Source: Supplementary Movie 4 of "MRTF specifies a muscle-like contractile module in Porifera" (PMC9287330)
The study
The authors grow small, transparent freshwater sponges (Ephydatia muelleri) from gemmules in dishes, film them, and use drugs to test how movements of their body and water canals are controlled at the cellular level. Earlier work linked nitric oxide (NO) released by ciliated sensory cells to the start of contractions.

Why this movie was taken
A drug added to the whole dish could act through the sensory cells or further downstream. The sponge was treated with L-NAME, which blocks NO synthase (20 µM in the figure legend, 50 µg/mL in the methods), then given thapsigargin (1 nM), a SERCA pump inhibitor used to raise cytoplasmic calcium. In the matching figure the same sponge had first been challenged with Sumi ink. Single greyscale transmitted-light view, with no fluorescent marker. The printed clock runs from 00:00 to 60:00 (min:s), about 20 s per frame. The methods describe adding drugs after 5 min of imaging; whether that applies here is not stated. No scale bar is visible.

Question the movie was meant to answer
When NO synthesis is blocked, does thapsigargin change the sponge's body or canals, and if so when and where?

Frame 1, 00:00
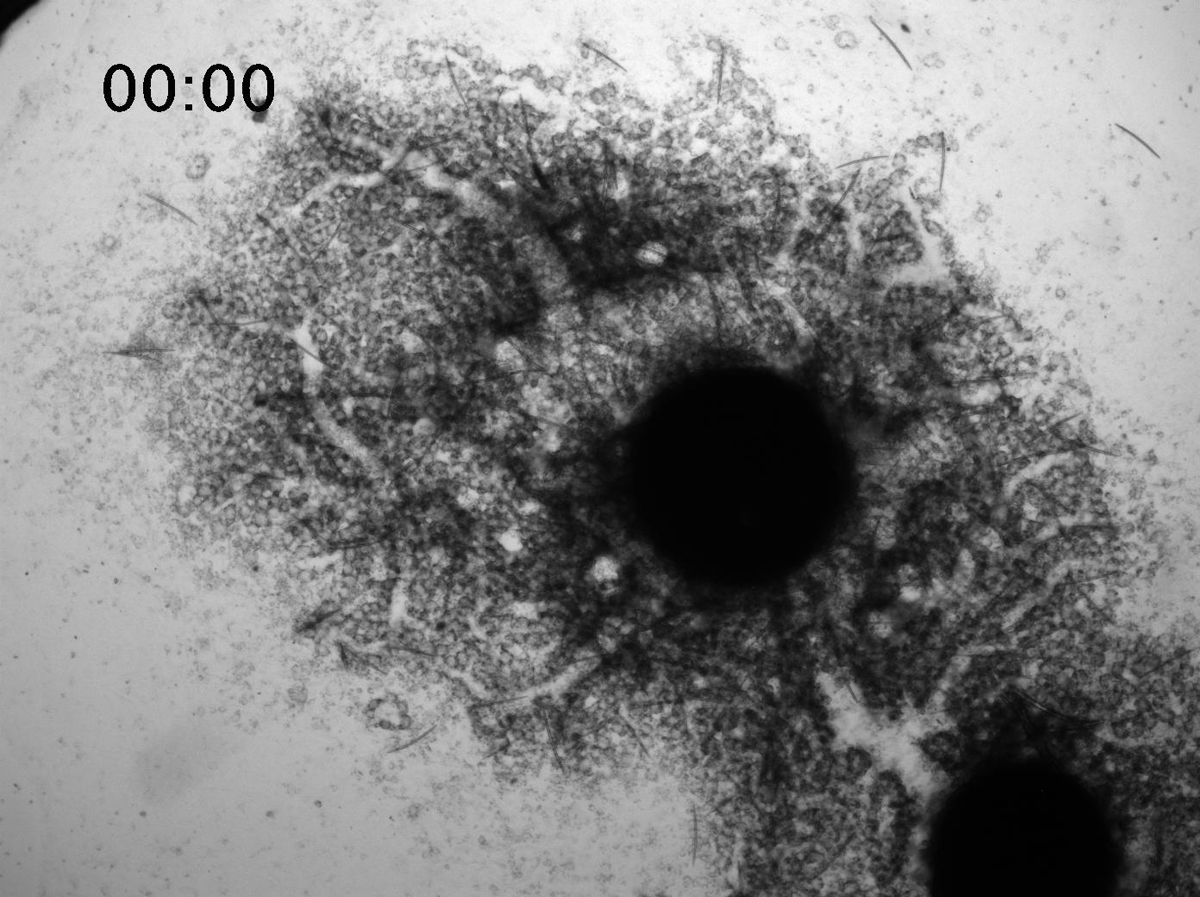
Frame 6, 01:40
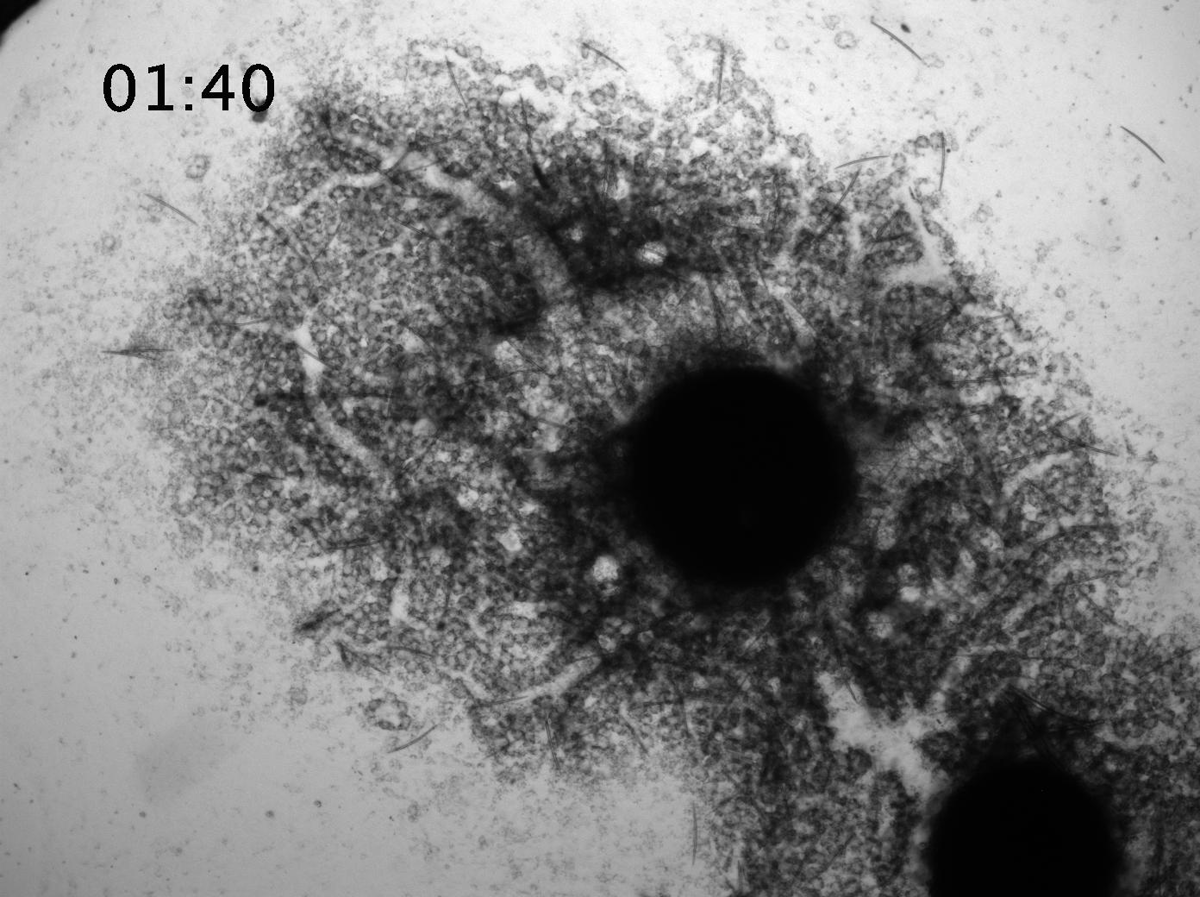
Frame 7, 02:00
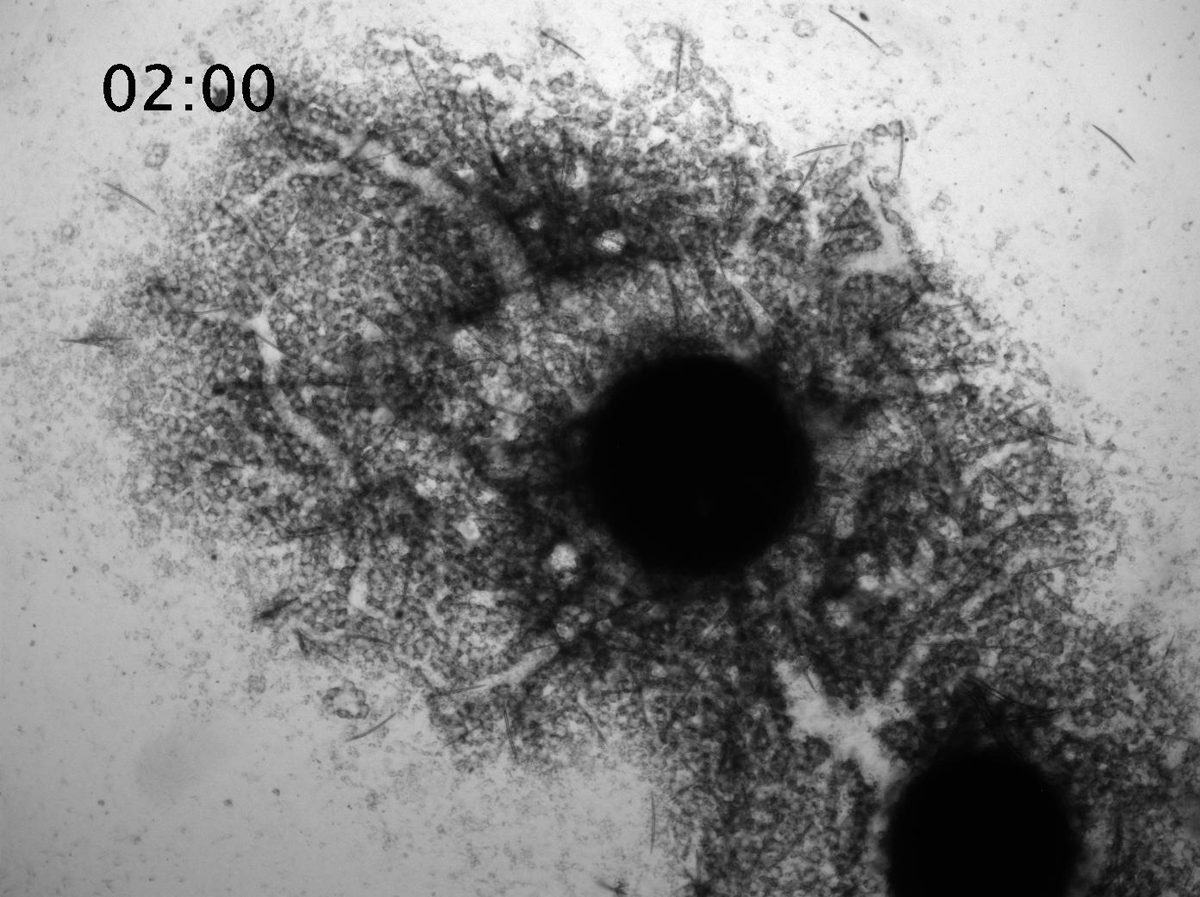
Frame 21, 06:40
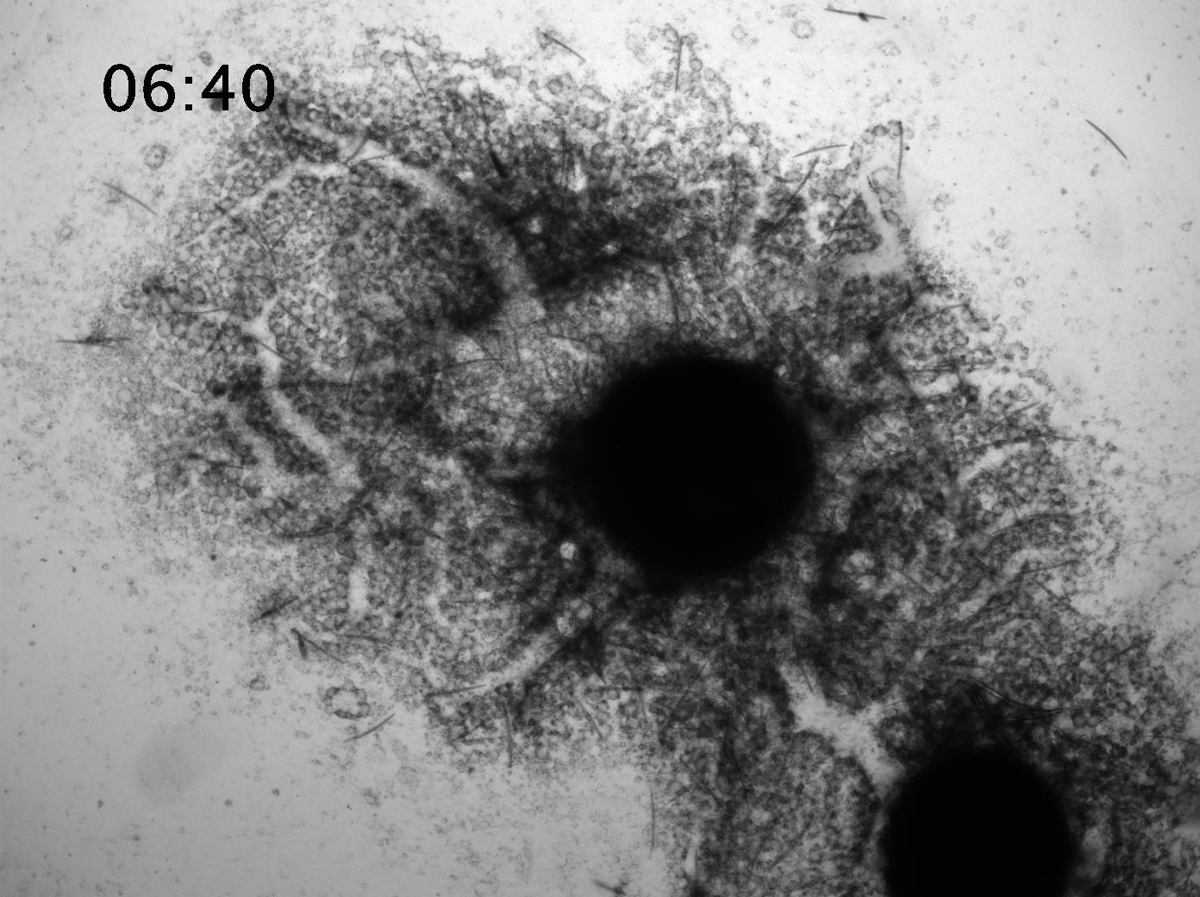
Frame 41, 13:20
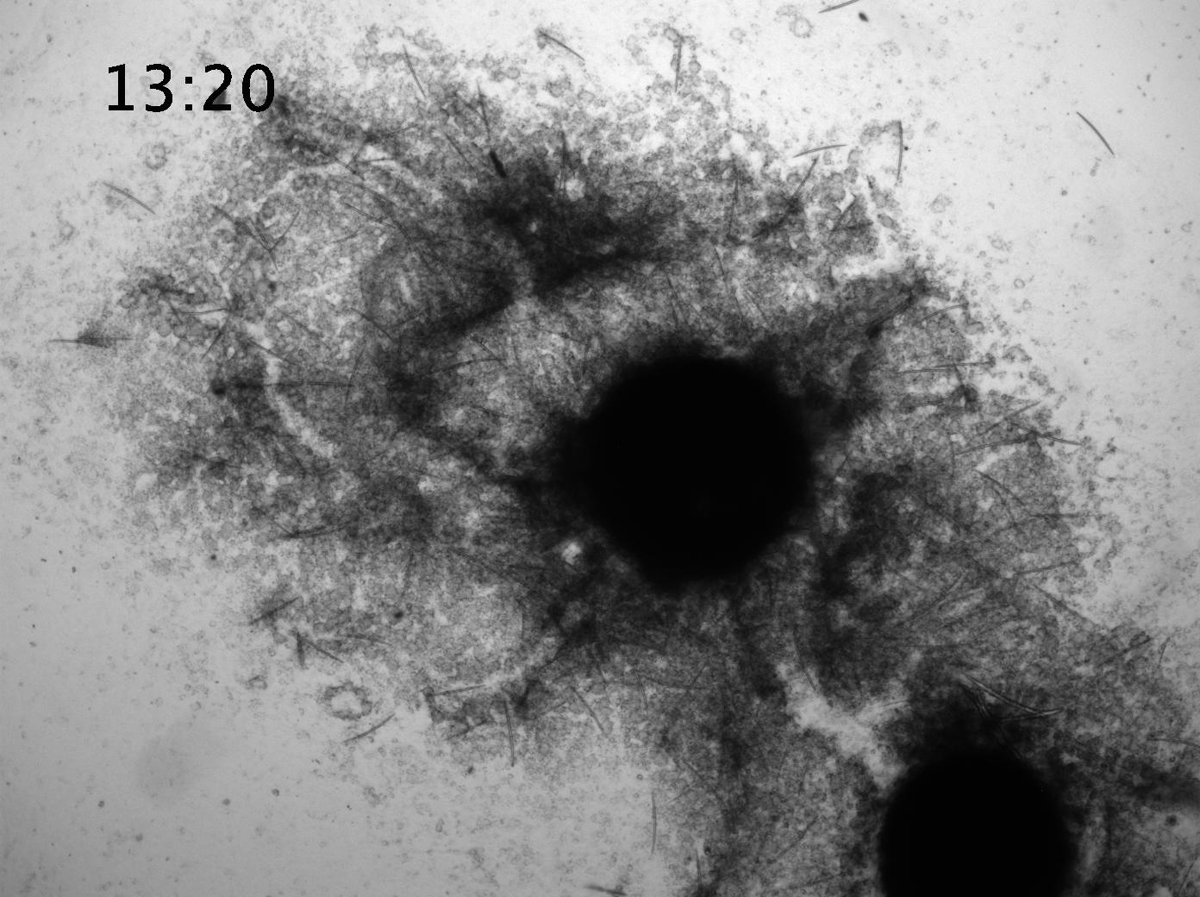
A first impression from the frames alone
The long canal closes from its inner end while its outer stretch still swells, possibly moving water away from the outlet. Seen: from about 07:20 the inner end narrows while the outer stretch keeps swelling until about 09:00, then narrows too, and the middle is nearly lost by 13:20. When the canal refills (about 51:00 to 58:40) it extends inward, so the inner end is among the last parts to reopen. The probable osculum is on the other side of the first gemmule, so the inner end may be the downstream end. Inference: a contraction that starts at the outlet side would trap water in the periphery or drive it backward, whereas peristalsis that empties the canal should run toward the outlet. Rising calcium that is not timed by the osculum's sensory cells could produce such a misordered squeeze. The connection between this canal and the probable osculum is not shown.

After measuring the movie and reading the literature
Inner half of one sponge canal narrows first
In one drug-treated freshwater sponge, the inner half of a long water canal starts to narrow one to several minutes before its outer half, but the later swelling of the space next to the sponge's outlet gives no support to the idea that water is driven backward, and the direction of flow was not measured.

Young freshwater sponges clear their canals by a slow 'sneeze': incurrent spaces shrink, water fills the excurrent canals, and these then contract toward the osculum. The first reader saw a long canal close from its inner end while its outer stretch swelled, and proposed that water was driven away from the outlet. No tracer, untreated along-canal measurement or replicate exists here, so flow and cause stay untested.

The sequence is partly right, in one canal of one sponge. After correcting one field jump, I straightened the canal and measured its bright width. All four readable inner segments start narrowing (f19-25, 06:20-08:00) before all four outer ones (f28-34, 09:00-11:00). Two of four outer segments clearly swell first, by 12-20%. But the inner end is still about 74% wide at 13:20, a mid-inner part narrows most, and the order of falling below 80% is not inner-to-outer. The refill claim fails: the middle reopens last. Outer widening of equal or greater size, though slower, also occurs in the ink movie of this sponge without any contraction, so the swelling alone is not special; inner narrowing is absent there.

Of three readable canals in the main movie, the long and bottom canals narrow first at the inner part, the left one does not. In the thapsigargin-only sponge, none of two canals with readable order does, and one narrows in its outer half. One animal per condition cannot assign this to NO.

Is water pushed backward? The authors' mask joins the canal, through an arch, to the outlet region, where the osculum tube lies. The inner end is therefore probably the downstream end, as the reader guessed. However, the outlet side does not contract first: its bright area rises from 1576 px at 05:00 to 3033 px at 16:20 and the arch beside it expands, then shrinks. Most of this growth comes after 09:00, when outer swelling has peaked; before then a stricter threshold even shows a fall, and the junction between canal and arch darkens. A brief outward displacement at about 07:00-08:40 is thus not excluded, but an ordinary staggered contraction explains the whole better. The osculum tube is mostly not visible from the start until about 23:00, so its part in the order is unclear.

The nearest paper opened reports waves across the body starting near the osculum in shaken sponges, and simultaneous responses to bath drugs. What remains new is a modest stagger within a canal. Separately, the figure draws this limb wider at '30 min' while the movie shows it narrower, and its photographs resemble earlier clock times (by eye).

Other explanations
1. Brief backward or trapped water while the inner half narrows (f21-27), about 20%. For: outer segments swell 12-20% in 2 of 4; the junction to the arch darkens; the outlet has not clearly swollen yet; no osculum tube visible. Against: outlet side swells from about f28 to f50 instead of contracting first; normal phase I also swells excurrent canals; similar outer widening occurs without any contraction in the ink movie. Not excluded for that two-minute window.
2. Apparent narrowing from overlying tissue, about 15%. For: a fold-bounded mound swells beside the mid-canal and contrast falls with width; the authors' mask draws this limb wider in a photograph resembling f41-50. Against: inner 24-48 px narrows at f21-23 while contrast is still above baseline (70 against 63), and inner and outer change in opposite directions.
3. Loss of NO misorders the squeeze: untestable here (one animal per condition, different canal layout); absence in thapsigargin-only (0 of 2) is compatible but is not evidence of cause.
4. Drift, focus or splice: under 5%.

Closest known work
PMC11883242 (opened, passages): nearest. In shaken E. muelleri, excurrent expansion starts near the osculum and crosses the body as a wave; bath drugs make all canals respond together. Left as new: under L-NAME plus a bath SERCA inhibitor, one long canal (and one further canal of the same sponge) narrows inner part first; this is contraction order within a canal, not expansion order across the body. PMC3890488 (opened, passages): osculum contraction, canal inflation, canal contraction, with high variation among canals in one sponge; no along-canal order. PMC9287330 (opened, source): biphasic cycle toward oscula, canal diameters averaged. Elliott and Leys 2007, cited in PMC11883242, was not found or opened. PMC4237394 and PMC9473484 seen only as search hits.

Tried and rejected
Whole-body texture-loss timing: wide scatter. Main movie: near gemmule median f23-25, far f30. Thapsigargin-only: f16-17 near, f19 far, similar. Mechanical: f43 near, f35-40 further out, the opposite. Not diagnostic. Unreadable widths dropped because the edge jumps to neighbouring bright tissue: 96-120 px after f37, 120-144 px, main right canal, and in the thapsigargin-only movie canal A inner quarter, canal D outer half, left canal inner quarter. Arch upper-edge detection unstable; brightness and kymograph used. My first claims that the outlet area nearly doubled together with the outer swelling, that the left canal weakly repeats the order, and that 3 canals of the thapsigargin-only sponge test it, were too strong and are withdrawn.

